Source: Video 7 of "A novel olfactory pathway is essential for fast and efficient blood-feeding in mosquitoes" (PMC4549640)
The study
The authors ask whether the piercing mouthpart (stylet) of female mosquitoes has a sense of smell and whether it matters in blood feeding. As part of this they put single mosquito odorant receptors into cultured Sf9 insect cells and test them with 16 chemicals.

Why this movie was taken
It is one of the live calcium imaging tests of the receptor AaOr49. Printed labels read "Or49 transfected SF9 cell" and "2-ethyl-1-hexanol 10-2" (the test chemical, presumably at 10^-2 M). In these tests AaOr49 is expressed together with the co-receptor AaOrco. Cells are loaded with the calcium dye Fluo-4 AM, brighter when calcium rises, and viewed on an inverted confocal microscope. The display is in false colour, apparently from dark purple (low) through blue, green and yellow to red (high); no colour key is given. Single panel. Images were taken every 2 s, up to 100 frames; no clock or scale bar is visible in the frames supplied, and the moment the chemical is added is not stated.

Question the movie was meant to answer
Does calcium in these cells change when the chemical is given, and if so, in which cells and when?

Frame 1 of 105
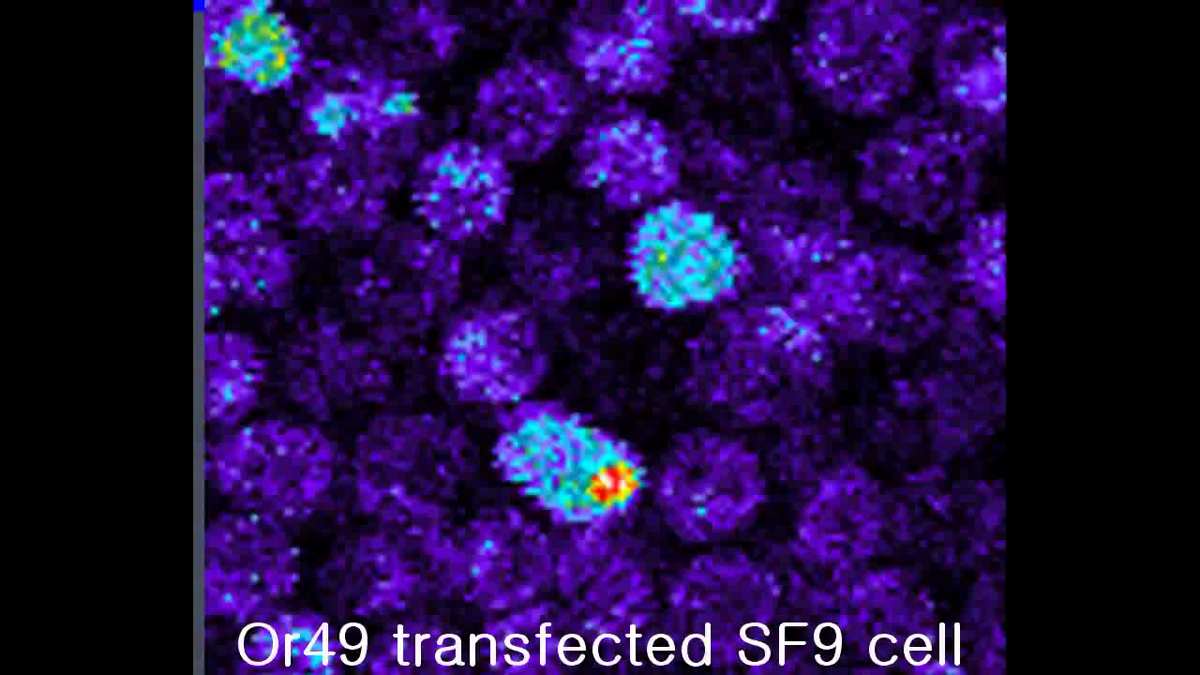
These are Sf9 cells, an ovarian line from a moth, made to carry a mosquito odour sensor. In other work, insect odorant receptors such as AaOr49 assemble with the co-receptor Orco into a cation channel in the plasma membrane; the tuning receptor largely determines which odorants open it. Opening lets in sodium and calcium, which pumps and exchangers later clear, and Fluo-4 reports the calcium rise in the cytosol. The test asks whether 2-ethyl-1-hexanol opens this channel. Transfection usually reaches only some cells, so a receptor-driven response may appear in a subset, with poorly expressing neighbours as a partial internal comparison.

Most of the crowded, rounded cells now give a weak Fluo-4 signal, consistent with low resting calcium, probably before the chemical arrives. A few are already brighter: one round cell near the centre is raised throughout, and an elongated cell nearby has an intense patch at one end. Because Fluo-4 is a single-wavelength dye, these could hold more calcium or simply more dye. The patch may be dye trapped in an organelle, a local calcium store, or a damaged or overlapping cell. One frame cannot show a response, so each cell must be judged against its own starting level.

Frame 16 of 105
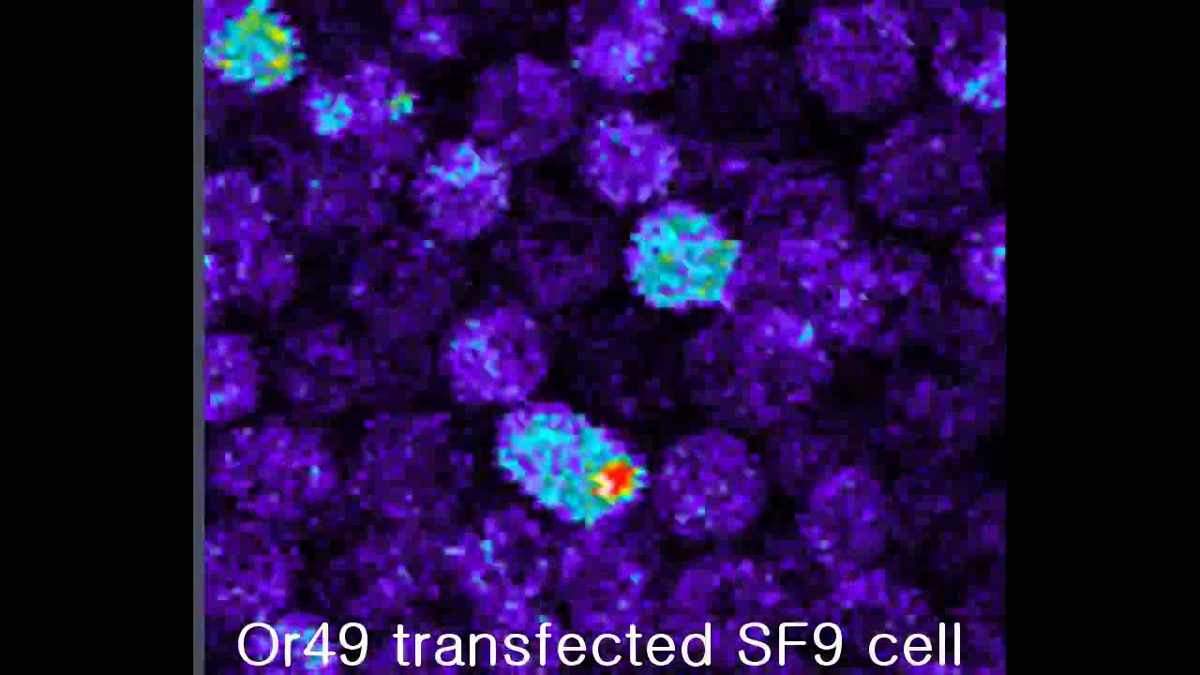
The cells hold their calcium steady over this interval, which holds only seven distinct images because each is shown for about three frames: about 12 s if they are consecutive 2 s images. Influx and leak from stores are probably balanced by pumps and exchangers, with few if any receptor channels opened by odorant. Dim cells stay dim, and the speckle within them changes from image to image without building into a rise or spreading to neighbours, so it is best read as detector noise at low signal.

The cells that began bright also stay near their own starting levels, with no spikes or oscillations. The intense patch at one end of the elongated cell persists in place, which makes a brief local calcium release unlikely and fits better with dye held in a compartment or a lasting local difference. Steadiness alone cannot separate high calcium from heavy dye loading.

Only the cell label is shown so far, so this is probably the pre-stimulus baseline, though an odorant already present without effect cannot be excluded.

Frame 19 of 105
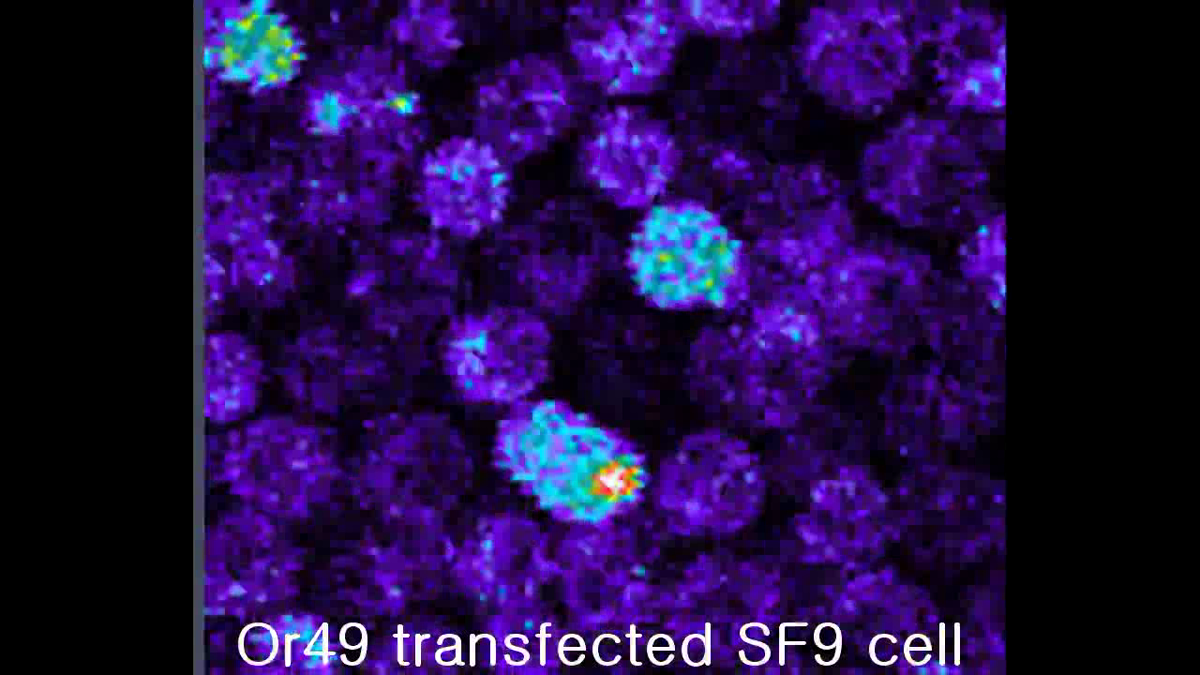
The cells remain at rest across this step, which is a single new image, about 2 s later if the images are consecutive. No dim cell clearly climbs above its own starting Fluo-4 level, and the raised cells, including the round central one, neither brighten throughout nor fade. Calcium entry and clearance therefore still appear balanced, with no sign of the sustained influx expected if many AaOr49/AaOrco channels opened.

Two moderately dim cells near the central bright one show small patches that rearrange, but their overall signal does not rise. The speckle changes in all cells at once when the new image arrives, which fits image noise better than local calcium release. The intense end of the elongated cell stays put, again favouring a lasting compartment or local difference over a passing calcium spike. The odorant label is still absent, so this probably extends the baseline.

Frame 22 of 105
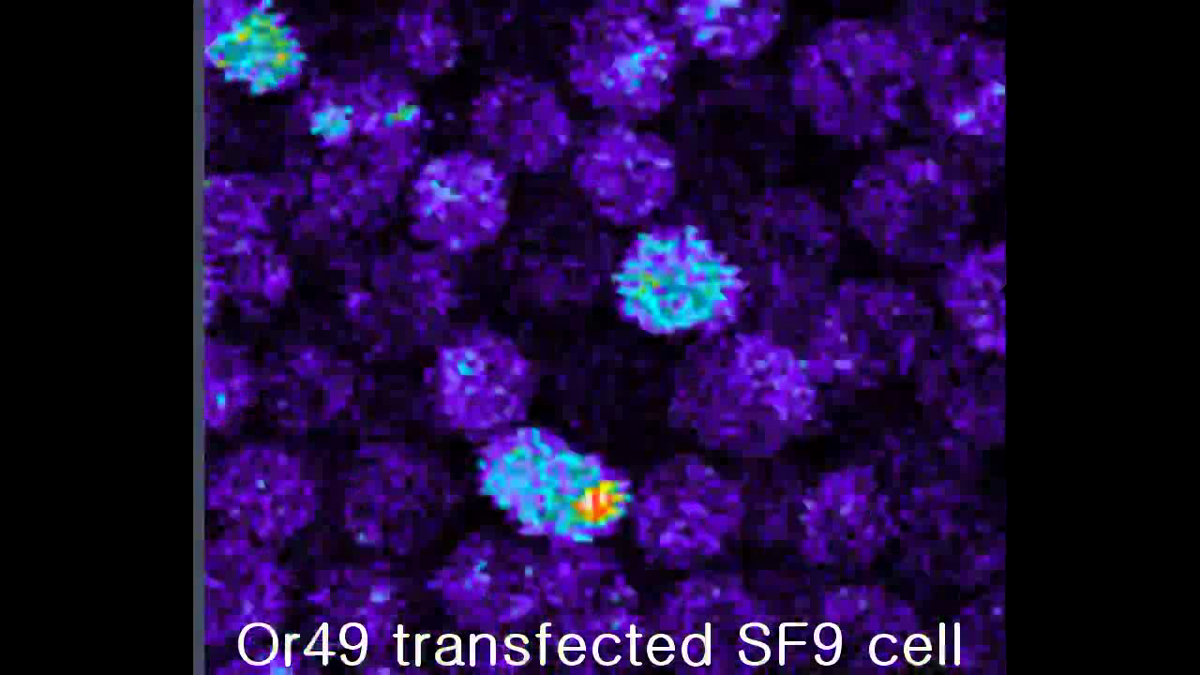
The cells are physically disturbed here, but their calcium does not rise. Between one image and the next almost the whole population shifts in roughly the same direction, by a little over a quarter of a cell width. Sf9 cells do not crawl in concert at this speed, so an outside push is the likely cause, most probably liquid being added. Two companion tests support that: with AaOr49 and benzyl alcohol a similar shift coincides with the odorant label, and with AaOr8 and 1-octen-3-ol loose cells are swept past as the field is disturbed, several images before the label. This jolt may therefore mark odorant delivery, although the chemical's label is still absent here.

Dim cells remain at low Fluo-4 signal after the jolt, so neither the push nor any odorant that has arrived has yet opened enough AaOr49/AaOrco channels to raise cytosolic calcium visibly. The elongated cell's intense end travels with it and looks slightly weaker, as does the round central cell; a small focus change or motion during the scan could explain this without calcium loss.

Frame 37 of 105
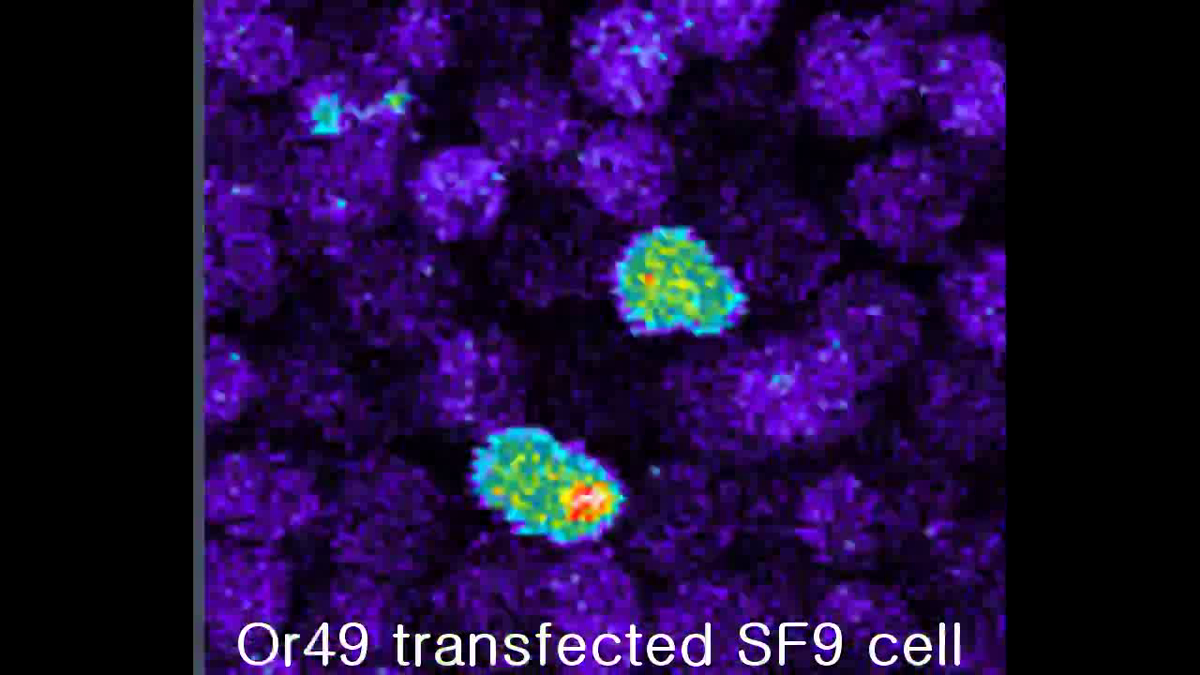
The two brightest cells now gain Fluo-4 signal, while most neighbours stay at rest. The round central cell and the body of the elongated cell change little at first, then climb together from two or three images after the jolt, over about 6 to 10 s if each distinct image is a 2 s acquisition. A cell-wide rise without spikes, soon after liquid was probably added, could mean calcium entry has begun to outpace clearance through AaOr49/AaOrco channels in well-expressing cells. In the companion AaOr49 test with benzyl alcohol, already bright cells likewise begin to rise at the same kind of disturbance. The odorant label is still absent here, so the delivery time remains inferred.

A drifting focal plane is a rival explanation: the central cell's outline changes from round to wedge-like, and dim cells beside the elongated one fade as the two brighten. The bright cell at the field's edge does the opposite, falling to its neighbours' level over about three images, starting as the other two begin to rise. It stays visible in place as a dim disc, so loss of dye through a leaking membrane is at least as likely as leaving the optical section; clearance of its calcium is less likely. An odorant response is therefore plausible but not established.

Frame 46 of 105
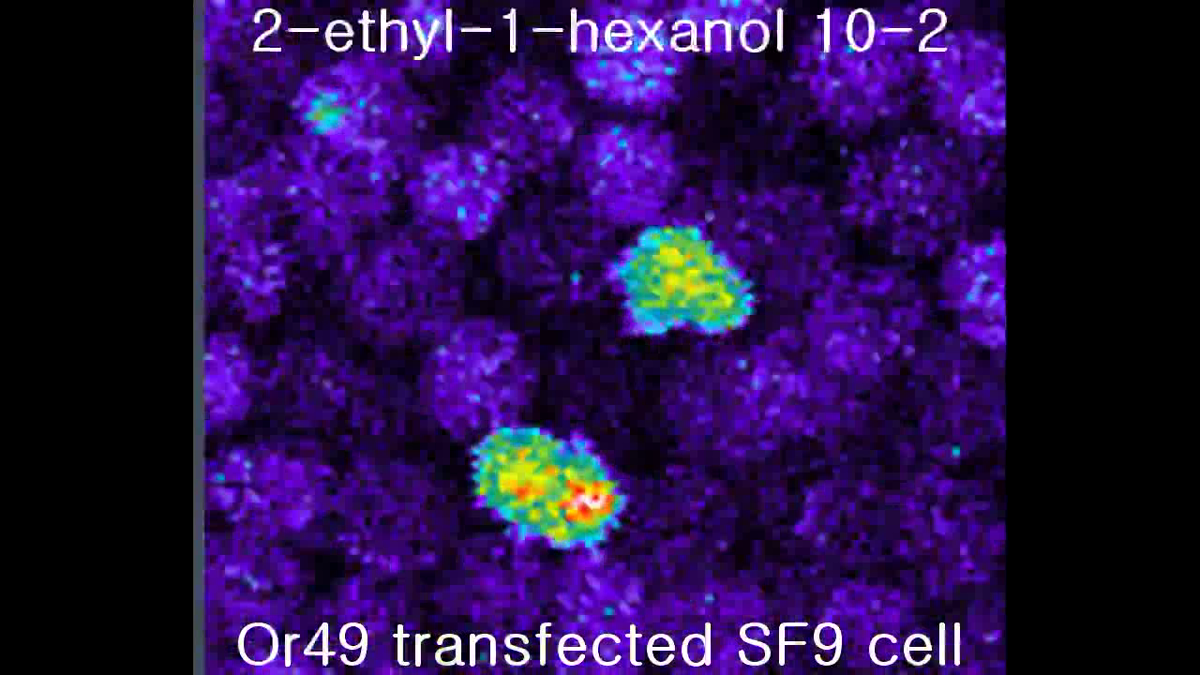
The elongated cell continues to gain Fluo-4 signal while the central cell's rise levels off, and neither makes an abrupt step when the 2-ethyl-1-hexanol label appears part-way through this interval. The label comes on in the middle of a repeated image, so it was added in editing and need not mark delivery to the second. The elongated cell's body brightens most, so it stands out less from its already intense end. A graded, cell-wide increase fits calcium entry exceeding clearance through open AaOr49/AaOrco channels; the rise began before the label but after the earlier jolt, which is the more likely delivery time.

Almost all dim cells stay near their own low levels, though they may simply lack receptor. The dark gaps between cells, however, begin to fill with weak signal. Dye starting to leak from cells into the medium would do this, as would a slow change of focus, so a general effect on membranes cannot be dismissed. The central cell becomes more wedge-shaped, some dim neighbours fade while another becomes clearer, and one end of a small bright thread-like structure is lost, which also fit either local membrane damage or a shifting optical section.

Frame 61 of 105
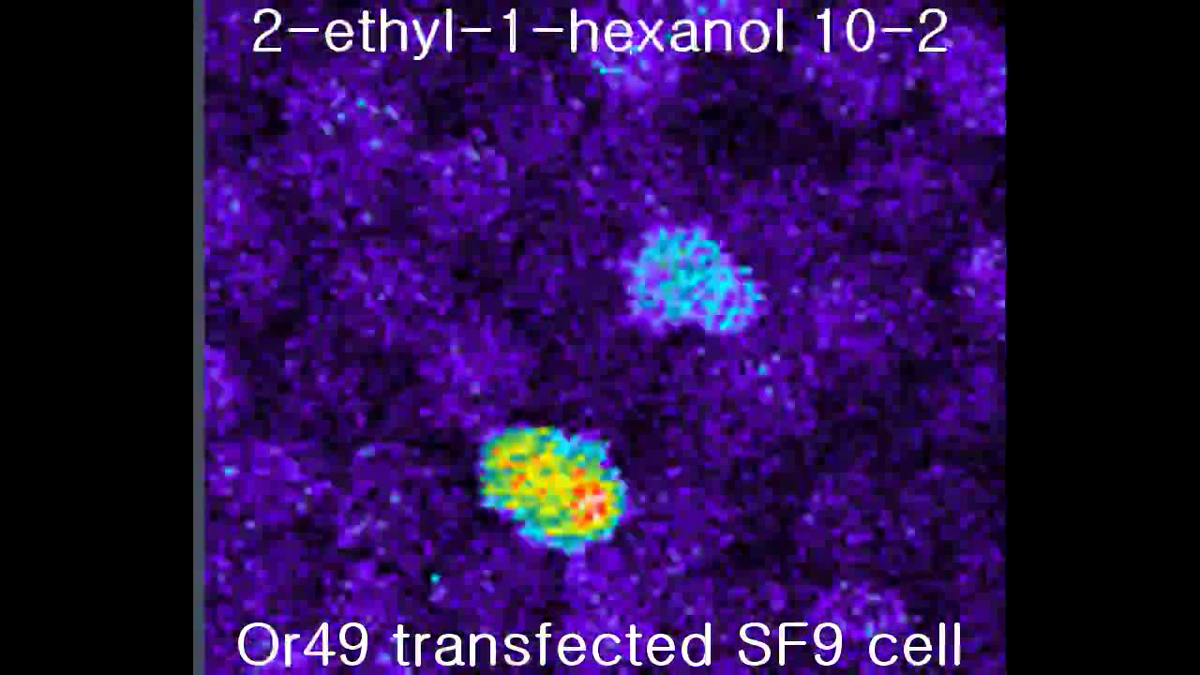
The two bright cells now part ways: the central cell loses its Fluo-4 signal while the elongated cell holds its own. The central cell stays high at first, then fades throughout, image by image, until it is slightly below its starting level, keeping its wedge shape and briefly showing a small dim bulge on its opposite side. Its calcium may be falling as AaOr49/AaOrco channels close or desensitise and pumps catch up, but dye escaping through a damaged membrane would look the same, and the bulge could be a membrane bleb. In the companion AaOr49 test with benzyl alcohol at the same labelled dose, one responding cell clearly blebs. The elongated cell's body stays bright, with its hottest end slightly weaker, so any calcium entry there still roughly matches clearance.

Many dim cells also fade, the rest of the small thread-like structure disappears, and the gaps between cells fill further until outlines almost vanish. This could be dye leaking into the medium: 2-ethyl-1-hexanol is a membrane-active alcohol, and 10^-2 M, if that is the dose, is near its solubility limit. Focal drift could contribute, though the elongated cell's edge stays fairly sharp. No new cell shows a clear calcium rise.

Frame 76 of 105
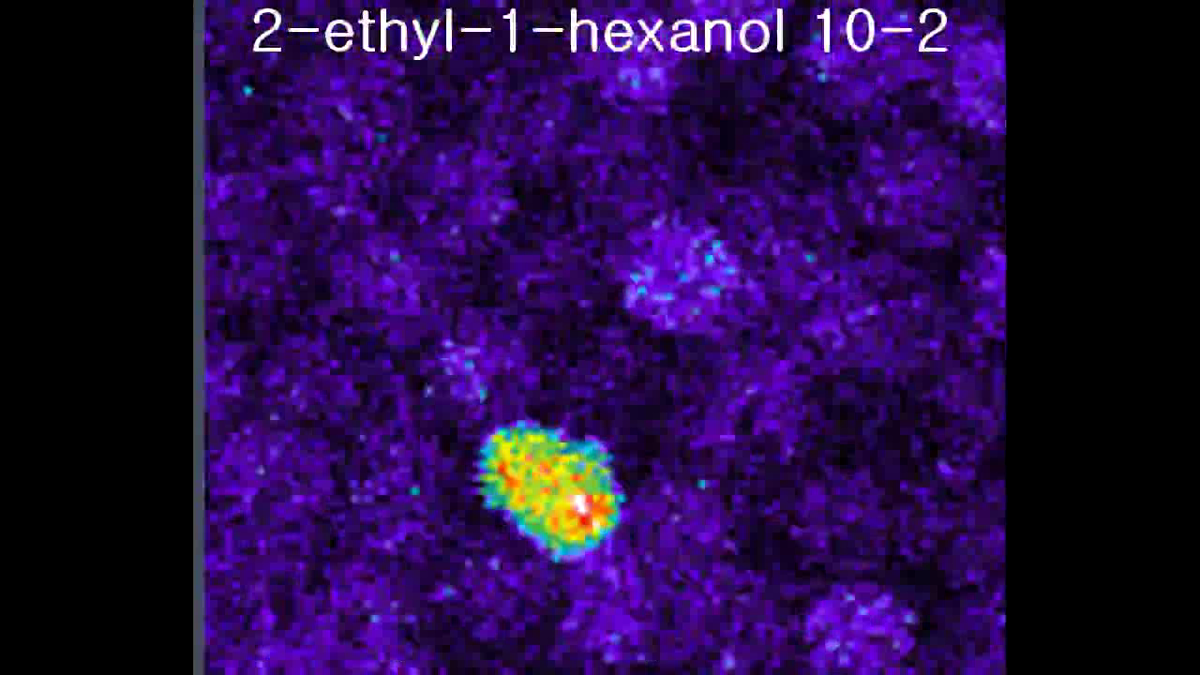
The central cell continues to lose Fluo-4 signal, while the elongated cell sustains a high one. The central cell dims gradually throughout until it barely exceeds its neighbours, apparently below the raised level it started with. Pumps clearing calcium after AaOr49/AaOrco channels close would be expected to return it to about its own baseline, so this deeper fall makes dye loss through a damaged membrane, or movement out of the optical section, more likely. Its wedge-like extension also fades, leaving a rounder outline, which fits a change of section. Bleaching alone is unlikely, because the elongated cell does not fade with it.

The elongated cell's body stays steady and its hottest end only flickers, so calcium entry and clearance there are probably still balanced, or the cell is simply retaining its dye. A few dim cells become slightly more distinct, but none shows a clear rise. A spreading odorant response across the population is therefore still absent.

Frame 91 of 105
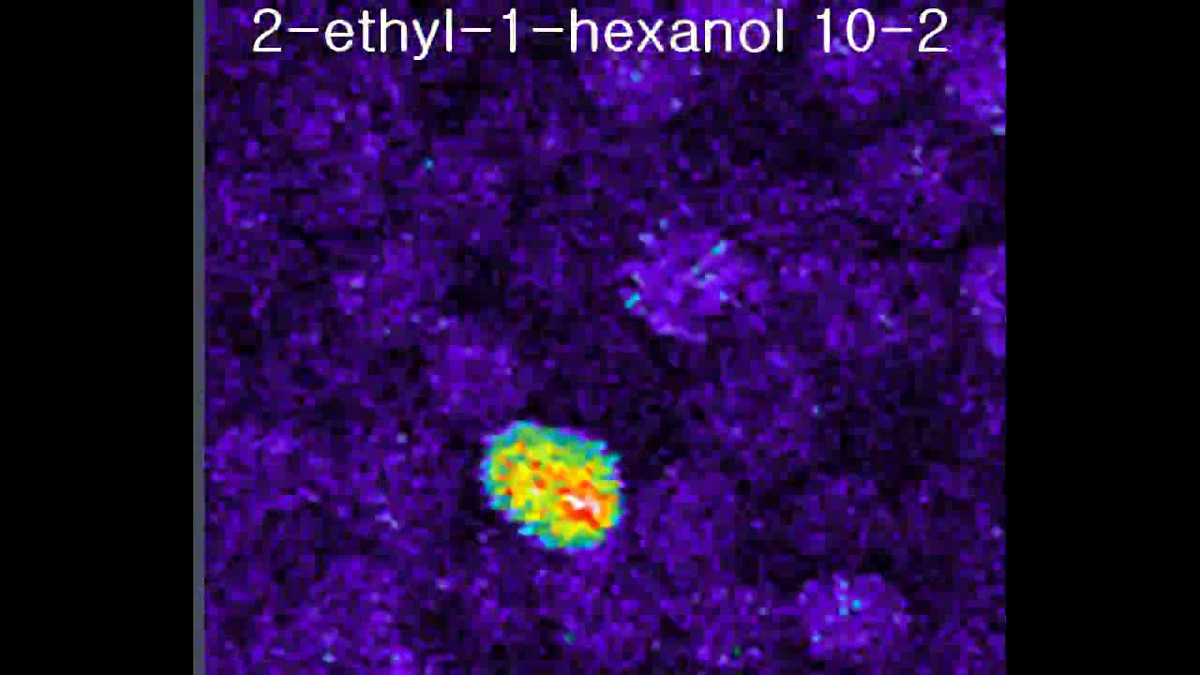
The cells have settled into a near-steady state: the elongated cell keeps its high Fluo-4 signal, and the rest stay low. Its body and hotter end only flicker around the same level, so its membrane is evidently still holding dye. Calcium entry, perhaps through AaOr49/AaOrco channels that remain open, may still match clearance. A cell that can no longer pump calcium out, or one that is simply heavily loaded with dye, would look just as steady.

The central cell's fall has largely levelled off, leaving it only slightly above its neighbours, with at most a little further dimming and no recovery. Its calcium could be back at rest, but the low plateau still fits lost dye or a changed optical section at least as well. The dim cells neither rise nor clearly fade further, so any general dye leakage has probably slowed. With 2-ethyl-1-hexanol still labelled as present, no additional cell is recruited, and the sustained high signal remains confined to one cell that was already bright at the start.

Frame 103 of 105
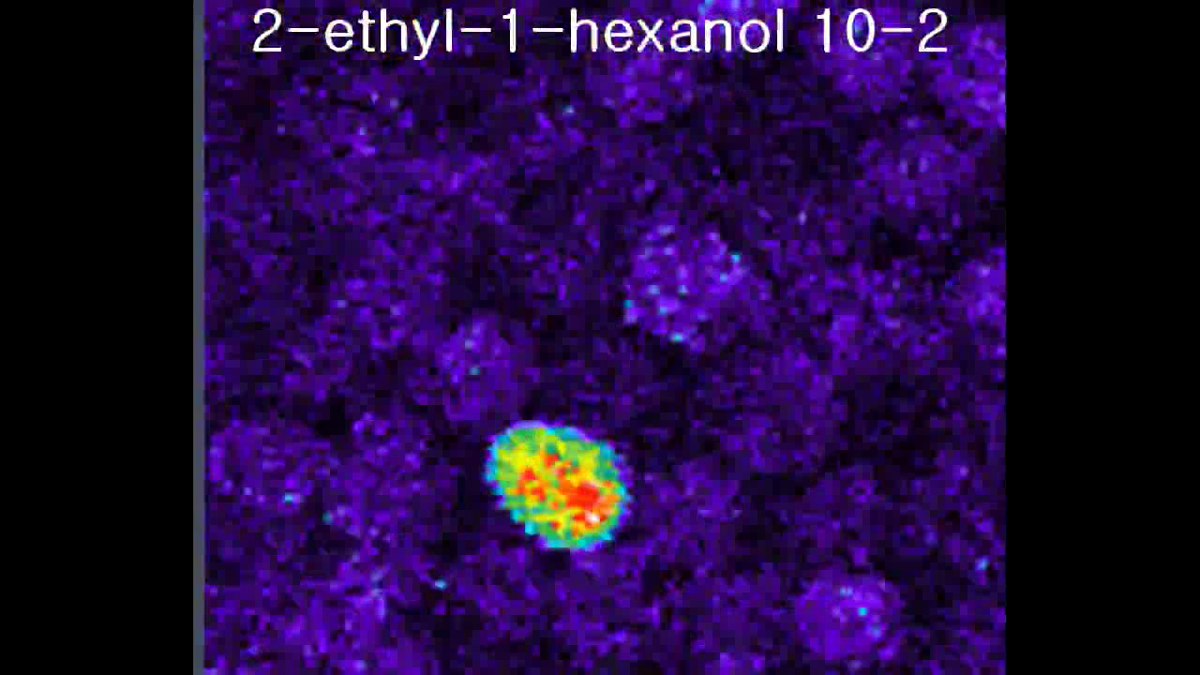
The cells remain in the steady state reached earlier, with no detectable calcium event over this interval. The once-elongated cell, now a compact oval, keeps a high Fluo-4 signal throughout its body; the hotter spots within it reshuffle between images without a clear rise or fall, so they do not indicate local calcium release. Its clean edge fits a cell still retaining dye, with entry and clearance either balanced or both minimal.

The central cell stays just above its neighbours and does not recover. One dim cell near the field's edge has slowly become a little clearer than it was at the start, too weakly to call a response while the gaps have brightened too; no other dim cell rises despite the continuing 2-ethyl-1-hexanol label.

Across the movie, two already bright cells rose soon after the jolt and before the label: one stayed high and the other fell below its start. AaOr49/AaOrco activation in a few expressing cells is a plausible reading, because the jolt probably marks delivery, but possible dye loss and focal drift leave it unproven. Cells carrying AaOrco alone, a solvent control and a final ionophore pulse would help separate these explanations.

